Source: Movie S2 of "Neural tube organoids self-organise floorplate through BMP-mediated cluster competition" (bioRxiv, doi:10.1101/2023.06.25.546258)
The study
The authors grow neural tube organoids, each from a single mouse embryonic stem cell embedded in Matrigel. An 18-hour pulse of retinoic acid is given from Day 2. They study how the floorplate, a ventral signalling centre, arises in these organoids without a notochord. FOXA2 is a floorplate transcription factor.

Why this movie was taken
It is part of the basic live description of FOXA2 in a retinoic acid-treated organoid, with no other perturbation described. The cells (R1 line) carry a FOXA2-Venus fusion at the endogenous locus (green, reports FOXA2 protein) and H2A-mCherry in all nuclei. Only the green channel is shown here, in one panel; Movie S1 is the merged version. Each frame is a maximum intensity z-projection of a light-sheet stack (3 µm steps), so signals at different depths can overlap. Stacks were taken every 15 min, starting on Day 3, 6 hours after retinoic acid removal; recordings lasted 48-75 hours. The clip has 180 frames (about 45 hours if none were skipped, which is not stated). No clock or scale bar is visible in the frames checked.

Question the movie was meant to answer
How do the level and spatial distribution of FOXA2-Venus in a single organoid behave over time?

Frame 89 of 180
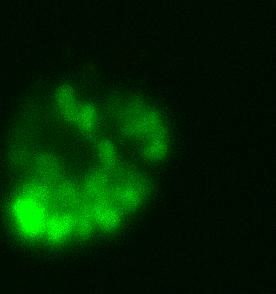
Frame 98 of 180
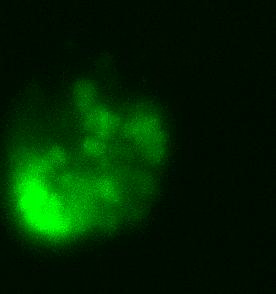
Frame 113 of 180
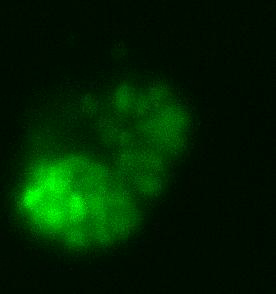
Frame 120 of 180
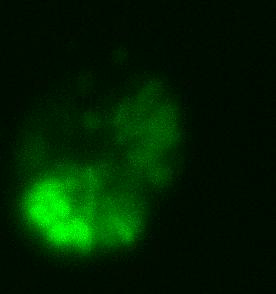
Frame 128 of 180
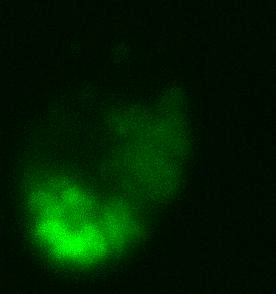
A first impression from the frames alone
Decline opposite begins around when the domain reaches its strongest, most compact state. Seen: the domain is at its brightest and saturated around frames 89-108, and the opposite cells start to decline at about frame 103. Established in other systems: Shh and FOXA2 reinforce each other, and Shh signalling also induces its own antagonists. Inference: the domain may have to reach a threshold before it represses distant cells or withdraws a shared resource. An equally good explanation needs no inhibitor: frame 103 is about 31 h after retinoic acid removal, so retinoic acid-primed expression may simply run out everywhere except where feedback has locked on. One organoid cannot separate these explanations, and saturation hides the true peak.

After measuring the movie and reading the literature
Opposite FOXA2 fades before the floorplate patch peaks
In this one mouse neural tube organoid, cells opposite the growing floorplate patch do lose FOXA2, starting slightly before the patch is at its brightest and well before the overall pattern is tightest; three other organoids show no fixed link to the patch's peak, the cause is untested here, and the paper already reports this kind of loss as competition between patches.

What is not tested comes first: no movie here perturbs the domain or reports BMP, so whether the domain causes the distant loss cannot be told.

A retinoic acid pulse makes scattered cells switch on FOXA2, and one patch survives as floorplate. The first reader saw cells opposite the patch begin to fade about when the patch was brightest and most compact, and asked whether it must reach a threshold before repressing the rest.

In this one organoid the fading is real. Far-side FOXA2-Venus holds until about frame 95, then halves about every 6 h, while the near side loses about 20% by the end. Nuclear mCherry there stays steady, so neither bleaching nor focus explains it. Frame 103 is a little late. "Brightest" is roughly right but clipped: the domain disc peaks near frame 109, after far loss starts. "Most compact" is not right for the overall pattern, which is near its widest at frame 87, though the bright core does tighten by frame 100. Total signal turns over together with far signal, and the domain itself dims and partly recovers, which allows a general decline plus local protection.

The coupling to the peak does not repeat clearly in any of the three other organoids. In Movie S4 the winner is saturated by frame 60 and the two losers decline later and not together. In Movie S6 the main organoid loses its dim cells while its domain is still growing, although the paper calls that movie sorting. Its neighbour, on the same clock, is half-depleted about 13 h later. That one pair speaks against a strict countdown from retinoic acid removal. Two results speak the other way: the delay from bright cluster to half-loss varies from about 21 to 112 frames across the four organoids, and S2 and S4 reach half-loss at similar times if the figure labels are used as the clock.

The paper reports this as cluster extinction. Clusters are more often lost when another is present, and perturbations implicate BMP4 as suppressor and NOGGIN as protector. Its own plot for the S4 organoid shows losers falling before the winner peaks, against a peak-triggered threshold. SHH is not required for clustering. Figure 2C also implies this movie starts about 5 h after the plotted zero.

I infer gradual suppression during domain growth, with fading retinoic acid drive contributing. Ablating the domain before frame 90, or aligning the authors' 300 recordings to cluster formation versus retinoic acid removal, would decide.

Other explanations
1. RA-primed expression runs out except where feedback has locked on (about 30% as main cause; likely contributes). For: total signal turns over with far signal at 93-95; bulk FoxA2 RNA peaks at 96 h then dips (Fig S1A); 14 of 52 single clusters vanish with no competitor and 2 to 0 exceeds expectation (Fig 2F); with the by-eye figure clock, half-loss falls at about 37 h in S2 and 34-37.5 h in S4, which agree. Against: the one S6 pair differs by about 13 h; the two S4 losers differ in onset (p90 falls to 85% at frames 102 and 127); BMP inhibition keeps more clusters. A clock private to each organoid is not excluded.
2. SHH or SHH-induced antagonists as trigger (about 5%). Shh RNA is rising at 96 h (Fig S1A), so timing does not exclude it, but Shh-/- organoids still concentrate FOXA2 (Figs 1D, S1C).
3. Cell sorting or rotation (about 5% as main cause in S2; larger in S6 main, which the paper labels sorting). In S2 the upper-right group fades where it stands over frames 113-140 and near signal does not rise as far signal falls.
4. Bleaching, focus, display (<5%). Far mCherry is steady. Saturation hides the domain's true peak.
5. Dilution by growth: affects the mean, not the sum, which falls 87%.

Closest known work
Nearest: the source preprint 10.1101/2023.06.25.546258 (opened), with the same organoid, same extinction and a proposed mechanism. What is left is only the timing of loss relative to domain state. PMC8159931 (opened): human neural tube organoids, FOXA2 scattered then patterned at fixed times after RA plus SAG; no within-organoid loss timing. PMC10369253 and PMC11554929 (abstract openings only): polarised spinal cord organoids; developmental timing in neural tube organoids. Five searches found no paper on domain maturity versus distant FOXA2 loss and did not return a journal version of the preprint.

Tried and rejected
Distance-from-domain masks: organoid growth adds area and moves the hinge to 79-88. Sustained 3 SD drop: late (109) because the plateau is noisy. Common excluded-cluster measure: S6 half-loss is robust to threshold (main 114-120, neighbour 170-171), but 85% onset is not independent of it (main 84-87, neighbour 94-111), so only half-loss is used. It also excludes S4's losing clusters, so hand-placed tracks were used there. Whole-organoid radius of gyration as domain maturity: it mostly reports loss of the opposite signal. An earlier reading that all four organoids show loss by fading was narrowed, because the paper classes S6 main as sorting.

